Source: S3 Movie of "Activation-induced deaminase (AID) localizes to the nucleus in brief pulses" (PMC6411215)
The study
The authors use time-lapse imaging of single living human cells to study where activation-induced deaminase (AID) is located over time. AID is an enzyme that deaminates cytosine in DNA; it has to act in the nucleus, but it can damage the genome, so its access to DNA must be controlled. Earlier knowledge came mostly from whole populations or fixed cells.

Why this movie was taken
It repeats, with a different fluorescent tag, imaging first done with AID-mCherry, and adds a marker to tell nucleus from cytoplasm. The cells are cultured HT1080 human fibrosarcoma cells, transfected and untreated, in asynchronous culture at 37°C and 5% CO2 on a DeltaVision microscope. Green is AID-GFP. Red is mKO2-CDT1, a fusion protein that labels the nucleus during G1 phase, so a cell outside G1 may show no red. Single panel, two colours merged; one frame every 10 min for 24 h. Scale bar 90 µm; no clock is printed.

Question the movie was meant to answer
Where is AID-GFP within individual living cells, and does its distribution between cytoplasm and nucleus change over time?

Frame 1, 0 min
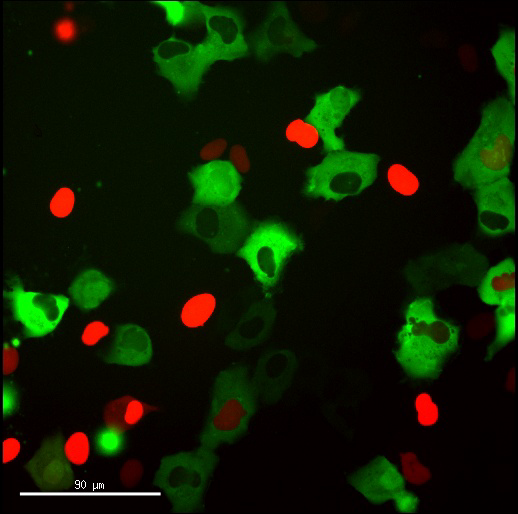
AID is a small cytosine deaminase that must enter the nucleus to reach DNA. Work in other cells shows that it carries import signals, is exported by CRM1 through a C-terminal signal, can be held in the cytoplasm, and is degraded faster in the nucleus. Its distribution is therefore a balance of fluxes. mKO2-CDT1 adds nuclear identity and timing: it accumulates in G1 and is destroyed by ubiquitin-dependent proteolysis as S phase begins.

At the start, most AID-expressing cells keep AID-GFP in the cytoplasm, leaving the nucleus as a sharply bounded dark oval or lobed shape, whether expression is strong or weak. A minority differ. In the rounded cell in the close-up, AID-GFP is nearly even across the nucleus and cytoplasm, and a few cells elsewhere, including one near the lower right, have nuclei as bright as or brighter than their cytoplasm. Neighbours in the same medium thus differ, as expected if single cells change state at different times, though stable cell-to-cell differences would look the same in one frame.

CDT1 levels vary widely, fitting an asynchronous population. Many of the strongest CDT1 nuclei lie in cells without visible AID-GFP, while several AID-excluding nuclei carry little CDT1, so exclusion is probably not confined to G1.

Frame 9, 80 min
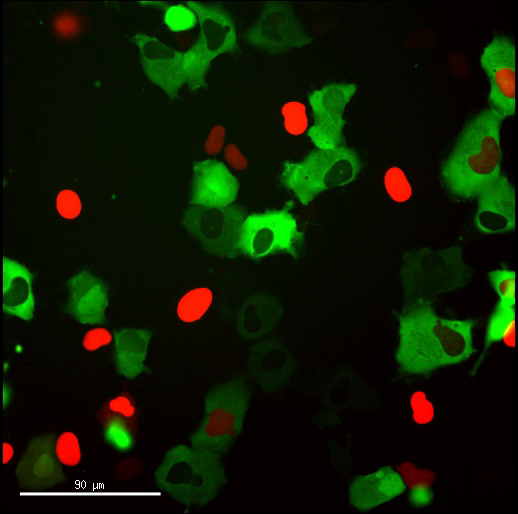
Single cells are switching AID-GFP between compartments, so part of the variation at 0 min came from cells caught in different states. The large lower-right cell excludes AID at first, has a nucleus brighter than its cytoplasm at 10-30 min and is dark again by 60. The kidney-shaped nucleus, partly filled at 0 and darker at 10, peaks at about 1.6 times its cytoplasm at 30-40. Its lower neighbour fills at 10-20, the CDT1-positive cell of the bottom-centre pair at 30-40, and that cell's lower-left partner at 60-70. Filling takes one or two frames, clearing about 10-30 min, and none rounds up or divides.

CDT1 shows that more than AID transport changes. As AID enters the large cell and the kidney-shaped nucleus, nuclear CDT1 falls by about a quarter to a third, the cytoplasm gains a little, and the nuclear level recovers within 10-30 min. Leakage both ways suggests a transient nuclear-envelope rupture, known in HT1080 cells (PMC8657813), or a brief collapse of transport. Enrichment above the cytoplasm needs import or binding as well; CRM1 export probably empties the nucleus afterwards.

Many cells exclude AID in every frame. The rounded close-up cell becomes nucleus-enriched by about 30 min and stays so, a slower or different state.

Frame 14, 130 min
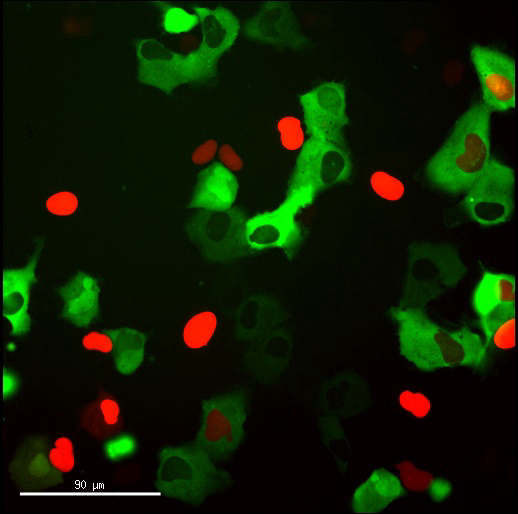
Nuclear entry of AID-GFP repeats in the same cells. The large lower-right cell, cleared by 60-70 min, fills again at 110-120 and excludes AID by 130. The kidney-shaped nucleus has another episode at 100-120, its lower neighbour at 100-110, and the CDT1-rich cell at the upper right edge fills at 120 and is clearing by 130. Four cells on the same side of the dish thus pulse within about 20 min. That may be coincidence, but a local or shared trigger cannot be dismissed.

The upper-right cell gives the clearest clue to mechanism. At 120 min its nuclear CDT1 falls by about a third while its cytoplasmic CDT1 rises several-fold; by 130 nearly all of it is nuclear again. The large cell loses about a quarter of its nuclear CDT1 at 110 and regains it at 120, while AID stays nuclear one frame longer. Two proteins crossing in opposite directions fit a transient envelope rupture best, with CDT1 re-imported and AID exported, probably by CRM1, after sealing. In other cells, ruptures are usually repaired within minutes and proteins with import or export signals are quickly re-sorted (PMC10933478).

The close-up cell stays nucleus-enriched, while strongly expressing central cells still exclude AID, so abundance alone does not trigger entry.

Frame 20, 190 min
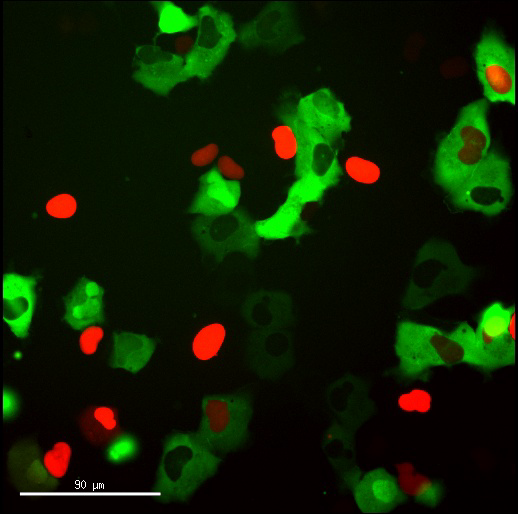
One of the strongly expressing central cells may have let AID-GFP into its nucleus. It excludes AID through 150 min, but from 160 to 190 its dark nucleus cannot be seen. Onset within one frame resembles the earlier pulses. However, the cell contracts at the same time, and its near-saturated cytoplasm could simply hide the nucleus, so this is weaker evidence.

The CDT1-positive cell of the bottom-centre pair has a partial entry: at 150 min nuclear AID rises to roughly 70% of the cytoplasm, then falls back by 170. Its CDT1 changes little, so any leak was small or fell between frames. This cell already pulsed at 30-40 min, so episodes recur about two hours apart with different sizes.

Other cells are quiet: the kidney-shaped nucleus, its lower neighbour and the large lower-right cell exclude AID throughout, so pulses do not follow a short, regular rhythm. The bottom cell stays nucleus-enriched. At the right edge, overlap of AID and CDT1 by 180-190 min is probably a bright cell lying over its neighbour's nucleus, not entry. Opposite states in cells sharing one medium point to control within each cell.

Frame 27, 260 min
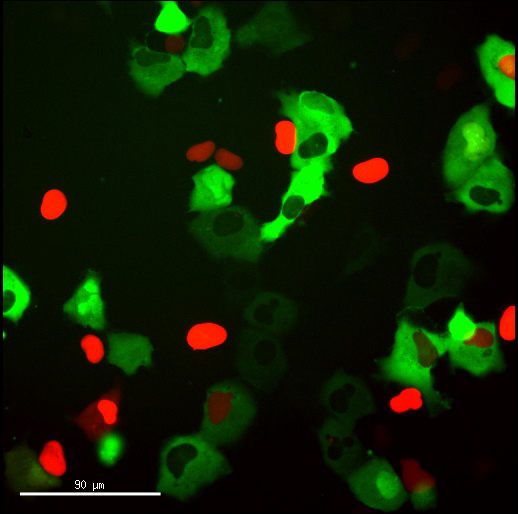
The cell with the kidney-shaped nucleus ends its quiet phase with its strongest episode so far. Its nucleus excludes AID-GFP at 220 min, matches the cytoplasm at 240 and holds nearly twice the cytoplasmic level by 260. At 230, as filling begins, nuclear CDT1 falls by about a tenth and the cytoplasm gains a faint CDT1 signal that persists to 260. Envelope rupture, or another loss of the nuclear barrier, is therefore likely at the start. Mixing alone would only equalise AID, so its excess probably reflects import or retention, perhaps by binding chromatin. The lower neighbour stays dark throughout, so these two are not locked together.

The dim lower cell of the pair above the bottom nucleus-enriched cell also pulses: its dark nucleus disappears at 210-220 and is returning by 230. Weak expressers can therefore admit and clear AID too.

The strongly expressing central cell shows a dark nucleus from 200 min. If its apparent entry at 160-190 was real, clearing took about one frame; otherwise bright cytoplasm had hidden the nucleus. The dim cell at the top loses its visible exclusion by about 230-260. At the right edge, the bright cell and its neighbour separate by 220, and the neighbour's CDT1 nucleus excludes AID.

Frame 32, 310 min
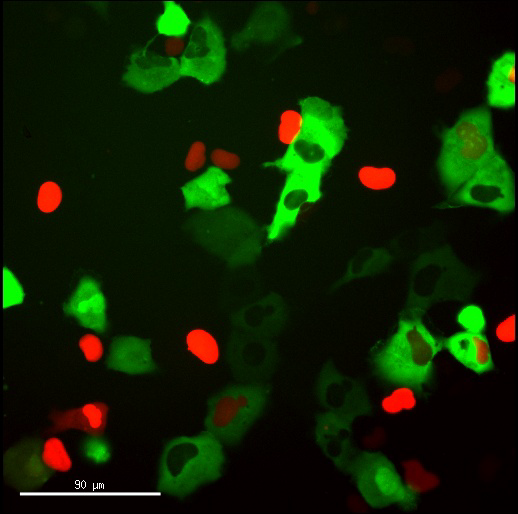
The cell with the kidney-shaped nucleus empties itself of AID-GFP after about an hour. Its nucleus holds about twice the cytoplasmic level at 270-280 min, declines from 290 and falls below the cytoplasm at 310, while the cytoplasm brightens. Transfer back across the envelope, probably by CRM1, therefore contributes. CDT1 stays mainly nuclear, but the faint cytoplasmic CDT1 that appeared as AID entered lasts while AID is enriched and returns to its earlier level by about 310. Its CDT1 record thus supports rather than weakens a breach of the nuclear barrier: it seems to re-seal, or full transport to resume, as AID is cleared. Duration varies within this one cell, since its earlier episodes lasted 20-40 min. The lower neighbour excludes AID throughout.

The lower cell of the dim pair above the bottom nucleus-enriched cell pulses a second time, at 270-280 min, and is dark again by 290, about an hour after its first episode. The dim cell below the bright angular central cell excludes AID through 300, then loses its dark nucleus at 310.

A faint cell right of centre gains AID-GFP, probably from new synthesis, and already excludes it, so exclusion does not require abundant AID.

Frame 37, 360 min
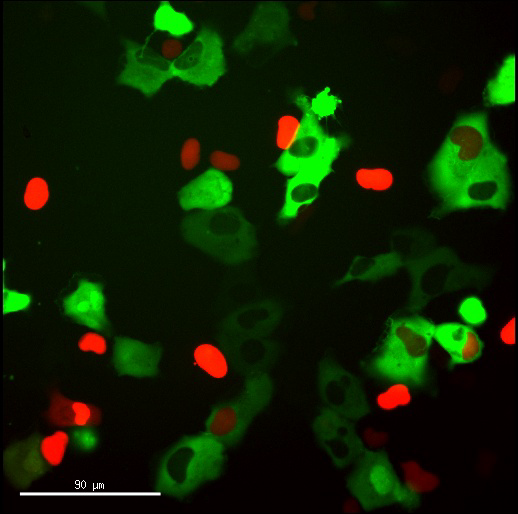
Two ways for AID-GFP to meet chromatin appear in this interval: an interphase pulse and a probable cell division. In the dim cell below the angular central cell, the nucleus matches the cytoplasm at 310-320 min, re-emerges at 330 and is clearly dark by 340. This visit of roughly 20 min occurs without rounding or division. The cell has no visible CDT1, so a brief envelope leak and an import surge cannot be told apart; CRM1 export probably clears AID.

At the left edge, a strongly expressing cell rounds up and by 330 has resolved into two bright rounded bodies, probably daughters. The frame edge cuts the cells, and saturation hides their nuclei until later.

The kidney-shaped nucleus finishes clearing AID while keeping CDT1. Bright streaks across it fade between 320 and 350, consistent with folds or ruffles of overlying cytoplasm rather than a stable nuclear deposit.

The uppermost cell in the bright central cluster frays at its edge by 330, then contracts into a compact body with blebs and retraction fibres, probably apoptosis though mitotic rounding remains possible. Its neighbours keep excluding AID. Another faint cell right of centre becomes visible and also excludes AID.

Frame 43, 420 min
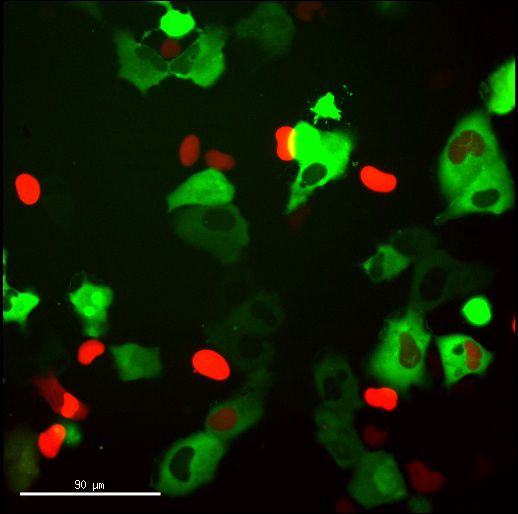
The lower cell of the dim pair above the bottom nucleus-enriched cell admits AID-GFP for a third time. Its dark nucleus is clear through 400 min and has nearly merged with the cytoplasm at 410-420, while the upper member still excludes AID. Earlier visits came at 210-220 and 270-280, so this nucleus opens or imports repeatedly, at intervals of one to two hours. Without visible CDT1, the movie cannot separate an envelope leak from an import surge here.

The lower neighbour of the kidney-shaped nucleus has a weaker, one-frame rise at 410, to about half its cytoplasmic level, and is dark again by 420. The kidney-shaped nucleus keeps AID out, so the neighbours act separately this time. Streaks return over it and over the large lower-right nucleus without filling either.

The upper cell of the bright central cluster loses its dark nucleus between 390 and 400 and forms a compact, saturated body larger than the former nucleus. Mitotic rounding is likely; saturation makes this poor evidence for a pulse. Its overlap with CDT1 belongs to the adjacent nucleus.

At the left edge, both probable daughters show dark nuclei again by about 370-390. The collapsed uppermost cell has shrunk and shed fragments without dividing, favouring apoptosis.

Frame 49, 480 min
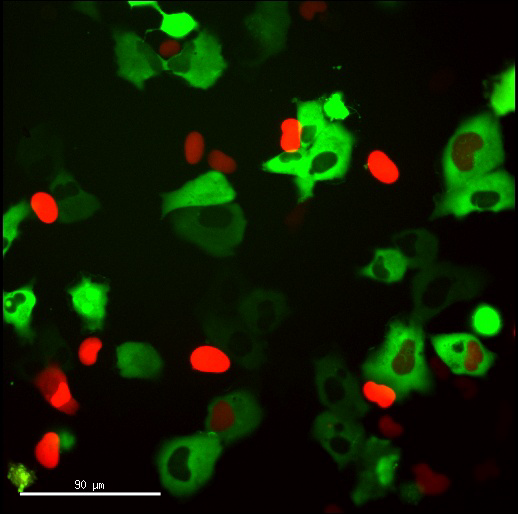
The upper cell of the bright central cluster has divided, and both daughters rebuilt AID-excluding nuclei. The rounded body resolves into two by about 430-440 min; the daughters flatten, and dark nuclei are visible in both by 450-460. AID mixes through the cell when the envelope breaks down in mitosis, so import-export control, perhaps with cytoplasmic retention, seems to be re-established within about 20-30 minutes.

Its interphase neighbour pulses without dividing: AID-GFP partly fills its nucleus at 430, is clearing at 440 and is excluded by 450. Division next door forces this cell to change shape, so mechanical strain on its envelope is one possible trigger; a surge in import is another. With no CDT1 visible in the cell, the movie cannot choose between them. The lower cell of the dim pair regains a dark nucleus by 430-440, ending its episode, so clearance works at low expression too.

The bottom nucleus-enriched cell retracts and becomes ragged by 480 while keeping its bright nucleus. Stress or early death is possible, but whether nuclear AID contributes is unknown. A newly visible cell at the left already excludes AID.

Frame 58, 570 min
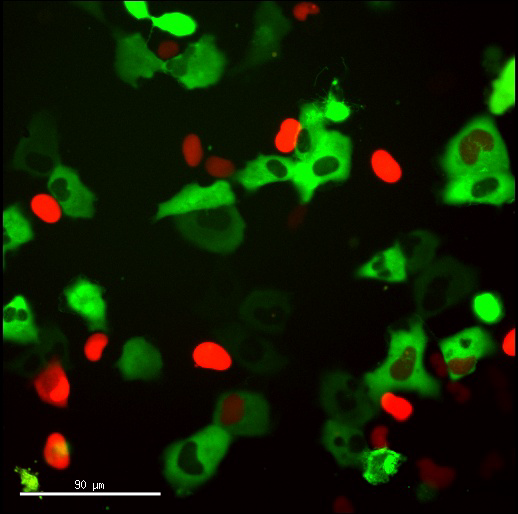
One strongly expressing cell at the centre of the cluster, the interphase neighbour of the divided cell, sends AID-GFP through its nucleus again. The nucleus excludes AID to 530 min, is at least as bright as the cytoplasm at 540, is fading at 550 and is sharply dark again by 560. It neither rounds up nor divides. Its first clear pulse came at 430, so the two are nearly two hours apart. Entry could begin with a brief envelope leak or a surge of import; without CDT1 in this cell neither is shown, and CRM1 export probably restores exclusion. The two daughters beside it keep AID out while the lower-left one spreads.

The bilobed-nucleus cell at the left accumulates AID-GFP, probably by continued synthesis, yet its nucleus stays dark: exclusion keeps pace with rising abundance. The left member of the top pair loses its dark nucleus at 560-570, probably a new entry. The kidney-shaped nucleus still excludes AID, although shifting bright streaks cross it and its lower neighbour.

The bottom nucleus-enriched cell shrinks into a ragged, bright-edged remnant, making death more likely; the cause remains unknown.

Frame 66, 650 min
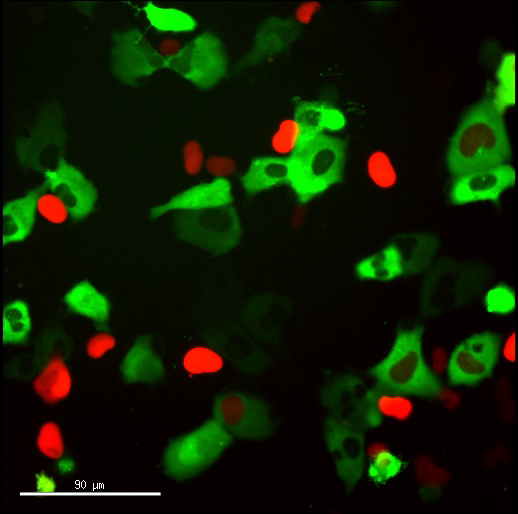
The lower-left member of the bottom-centre pair, which last admitted AID-GFP at 60-70 min, begins a much longer nuclear visit. Its nucleus is sharply dark at 580 min, mostly filled at 590-600, faintly outlined at 610-620, then matches or slightly exceeds the cytoplasm at 640-650. The cell neither rounds nor divides. A breach of the envelope followed by re-import, or net import overtaking CRM1 export, could do this; the outline at 610-620 may be a partial recovery before renewed entry. Its adjoining partner retains CDT1 and keeps excluding AID, so contact does not synchronise them.

The left member of the top pair ends the entry that began at 560-570: the nucleus is reappearing by 590-600 and clearly darker than the cytoplasm by 610-630. This was another visit of about 30 min, not a lasting loss of exclusion. Both daughters in the bright cluster remain AID-excluding where their nuclei can be seen.

Bright streaks extend beyond the kidney-shaped nucleus toward the cell border at 580 and cross its lower neighbour's nucleus at 600 and 640. Moving surface ruffles or overlapping cell edges fit these better than nuclear folds, and both nuclei still exclude AID beneath them.

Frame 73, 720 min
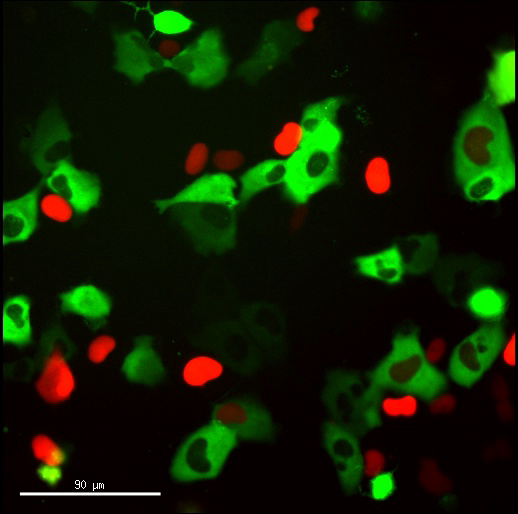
The lower-left member of the bottom-centre pair ends its episode and restores cytoplasmic AID-GFP. Its nucleus stays near or above the cytoplasmic level to 670 min, darkens at 680 and is distinctly dark by 690-700. Clearing thus takes about 20 minutes, after roughly 80 minutes of entry. The cell neither rounds nor divides, so CRM1 export has probably regained control, perhaps helped by nuclear degradation. The cytoplasm does not obviously brighten, but export need not raise it much because its volume is larger. The CDT1-positive partner keeps excluding AID throughout, so their cycles remain independent.

The kidney-shaped nucleus and its lower neighbour stay AID-excluding although the neighbour contracts against the larger cell, so this change in shape does not trigger entry. The former nucleus-enriched cell near the bottom condenses from a ragged remnant into a compact bright body, consistent with death. A bright round cell at the right drifts inward without dividing; saturation hides its nucleus, so it gives no evidence of AID entry.

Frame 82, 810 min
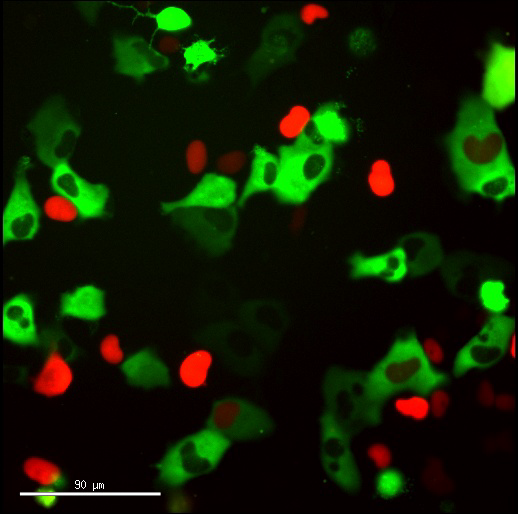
Two weakly expressing cells admit AID-GFP into their nuclei at almost the same time, well apart from each other. The dim cell beside the small bright angular cell, right of centre, excludes AID at 740 min, loses its nuclear outline at 750-770, shows a dark nucleus again at 780 and excludes AID sharply by 790-800. The upper member of the dim pair, above the former nucleus-enriched cell, had kept dark nuclear lobes for hours; it is filled at 760-770, clearing at 780 and dark at 790. Neither rounds nor divides, and their touching neighbours keep AID out. Entry may start with a brief envelope leak or a surge of import; CRM1 export probably ends it.

The kidney-shaped nucleus stays AID-excluding with its CDT1, so its quiet phase now far outlasts the gaps between its early episodes.

The right member of the top pair pulls in its edges between 720 and 750 min and becomes a bright, spiky body. It has not divided by 810, so apoptosis is more likely than mitosis. The round cell at the right becomes lobed, probably blebbing, and the dead cell near the bottom dims, probably leaking AID-GFP. The brightness of such compact bodies says nothing about nuclear entry.

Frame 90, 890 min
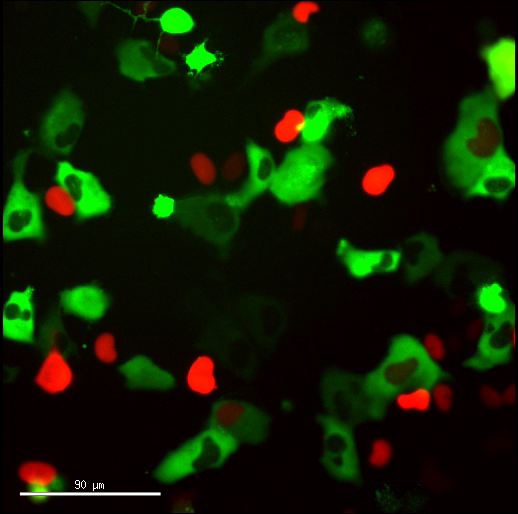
The large cell in the bright central cluster concentrates AID-GFP in its nucleus, one of the clearest episodes so far. Its nucleus is still dark at 840 min, then much brighter than the cytoplasm at 850, while the cytoplasm dims. This supports transfer of existing AID rather than new synthesis. Passive mixing through a ruptured envelope would only equalise the compartments, so the excess needs import or nuclear retention; a rupture could still have started it, as the leak of CDT1 suggests in other pulsing cells. The nucleus stays enriched to 880, then begins to fade and becomes patchy by 890. No CDT1 is visible in this cell, so rupture cannot be tested here, and entry probably does not require G1. Its narrow, touching neighbour excludes AID throughout.

The upper member of the dim pair near the bottom starts another visit: its nuclear lobes disappear at 880 and are only faintly outlined at 890.

The bright angular cell, already lacking a clear dark nucleus, blebs violently by 840 and is a compact ball by 850, probably apoptosis. Whether nuclear AID contributed is unknown. The dim cell beneath survives and keeps excluding AID. The dead cell near the bottom disintegrates into specks.

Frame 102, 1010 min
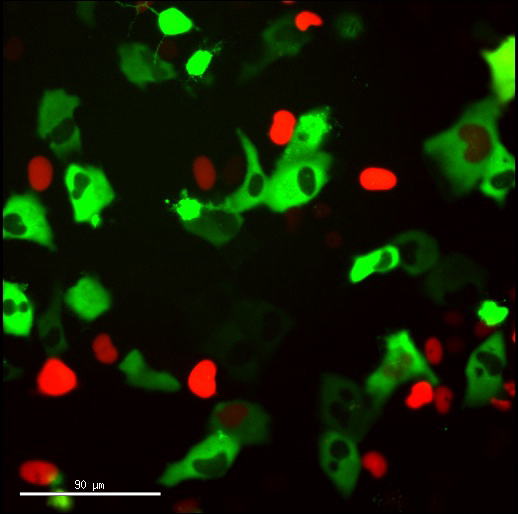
The upper member of the dim pair near the bottom has become a rapid pulser. AID-GFP fills its bilobed nucleus at 900-910 min, is cleared at 920-930, returns at 940-950, is cleared at 960, returns at 970-980 and partly again at 1000. Gaps between visits are only 20-40 min, while its lower neighbour stays sharply dark, so focus does not explain it. Repeated failure of a weakened envelope is a likely cause; an oscillating transport balance is another.

The large cell in the bright cluster finishes its enrichment: its nucleus falls below the cytoplasm at 900 and is dark by 910, staying so to 1010. About 40 minutes of enrichment thus ended within some 20-30, and cytoplasm near the nucleus brightened meanwhile. Export, probably through CRM1, therefore fits better than degradation alone, although cell shape also changes.

The dim cell right of centre pulses a second time: it excludes AID at 910, is uniform at 920-940 and excludes again by 950, nearly three hours after its first pulse.

The large lower-right cell contracts by 1010, and thicker cytoplasm over its CDT1 nucleus looks mottled; this does not show entry. Two faint CDT1 nuclei emerge below the cluster by 970, probably daughters entering G1. The kidney-shaped nucleus keeps excluding AID.

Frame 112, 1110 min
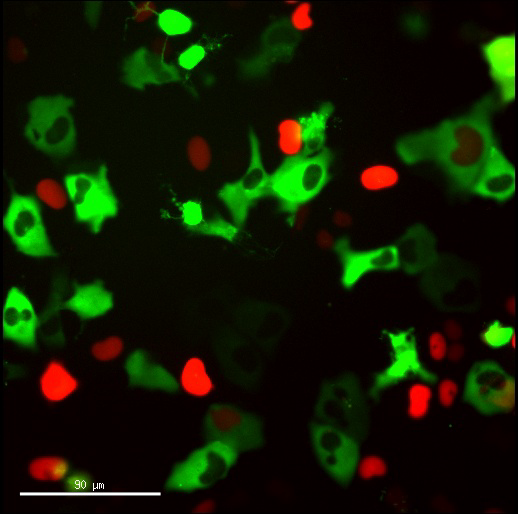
AID-GFP keeps visiting nuclei, mainly in two weakly expressing cells. The upper member of the dim pair near the bottom fills at 1040-1050 min, is dark at 1060-1070, and fills again at 1090 before its lobes reappear by 1100-1110. The dim cell right of centre has its third visit at 1090-1100, with the nucleus returning at 1110, about 160 min after its second. Neither divides, and adjoining cells keep dark nuclei in the same frames. Such different intervals argue against one common clock; unequal envelope stability or transport capacity could explain them.

Elsewhere exclusion holds while cells remodel. The cell with the kidney-shaped nucleus pushes out a broad lobe, and a bright cell at the left edge grows a long tail at 1060-1090 and pulls it in by 1110. Both keep dark nuclei, so migration-like shape change alone does not trigger entry.

Two moderately bright cells at the left, one polygonal and one elongated, show no dark nucleus. They may hold AID evenly across both compartments, but thick cytoplasm could hide their nuclei.

The large lower-right cell contracts into a spiky bright body by 1060, hiding its CDT1 nucleus; stress or early death is likely. The dim cell beneath the blebbed ball also shrinks, leaving retraction fibres by 1110, and the upper cluster cell becomes granular.

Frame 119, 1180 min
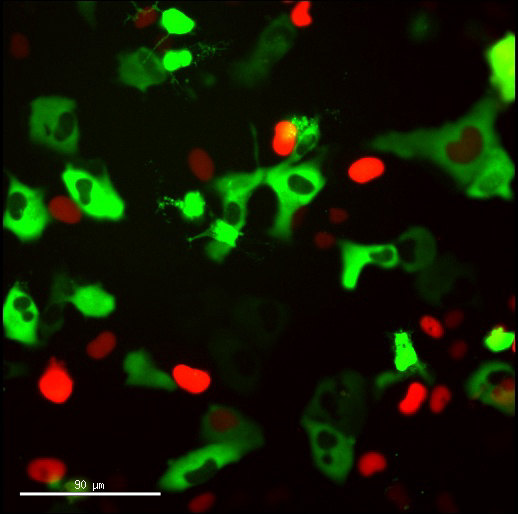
The lower neighbour of the cell with the kidney-shaped nucleus begins another nuclear visit of AID-GFP. Its nucleus is sharply dark through 1170 min, and by 1180 it nearly matches the cytoplasm, leaving only a faint outline. It has pulsed before, at 10-20 and 100-110 min and weakly at 410, so long quiet periods separate its episodes. The cell neither rounds nor divides; a brief envelope leak or a surge of import would both fit this one-frame onset. The kidney-shaped nucleus itself stays AID-excluding with its CDT1, so the two remain uncoupled despite contact.

The upper member of the dim pair near the bottom pulses twice more, at 1120-1130 and 1150-1160, with dark lobes at 1140 and 1170-1180. A cycle of about 30 min, against hours for most cells, shows how widely the frequency of entry differs.

In the central cluster, the narrow cell draws its upper process into a thin tether while its nucleus moves down the cell body, yet AID stays out, so neither migration nor nuclear repositioning triggers entry. The granular upper cell also keeps a dark nucleus, so it still maintains a working barrier.

The dim cell beneath the blebbed ball contracts into a spiky bright body, and the lower-right cell compacts further; both are probably dying.

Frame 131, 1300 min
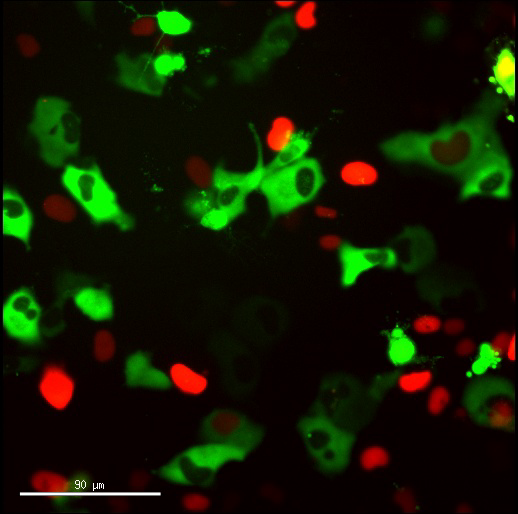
Three cells complete nuclear visits of AID-GFP. The lower neighbour of the kidney-shaped nucleus is clearing at 1190 min and dark by 1200. The dim cell right of centre fills for the fourth time at 1210-1230 and is dark by 1240, after visits at about 750-770, 920-940 and 1090-1100. The upper member of the dim pair near the bottom fills at 1200-1210, clears by about 1230, and fills again at 1280-1290, with its nucleus returning at 1300. Clearing within 10-20 minutes without division fits renewed dominance of CRM1 export, whatever opened each episode. Visits recur in the same few cells, while the kidney-shaped nucleus excludes AID throughout, so susceptibility differs between cells.

In the central cluster, the granular upper cell shows a dark nucleus through 1280 that brightens toward cytoplasmic level by 1290-1300, possibly starting an entry, though contraction and overlying cytoplasm could mimic this. The large cell retracts its lower process and its nucleus turns, yet AID stays out.

The upper right-edge cell contracts and blebs by 1300, and the smaller bright cell at the lower right edge breaks into lobes from 1260, both probably apoptotic. The ball beside the cluster dims from 1200, probably leaking AID-GFP through a failing membrane.

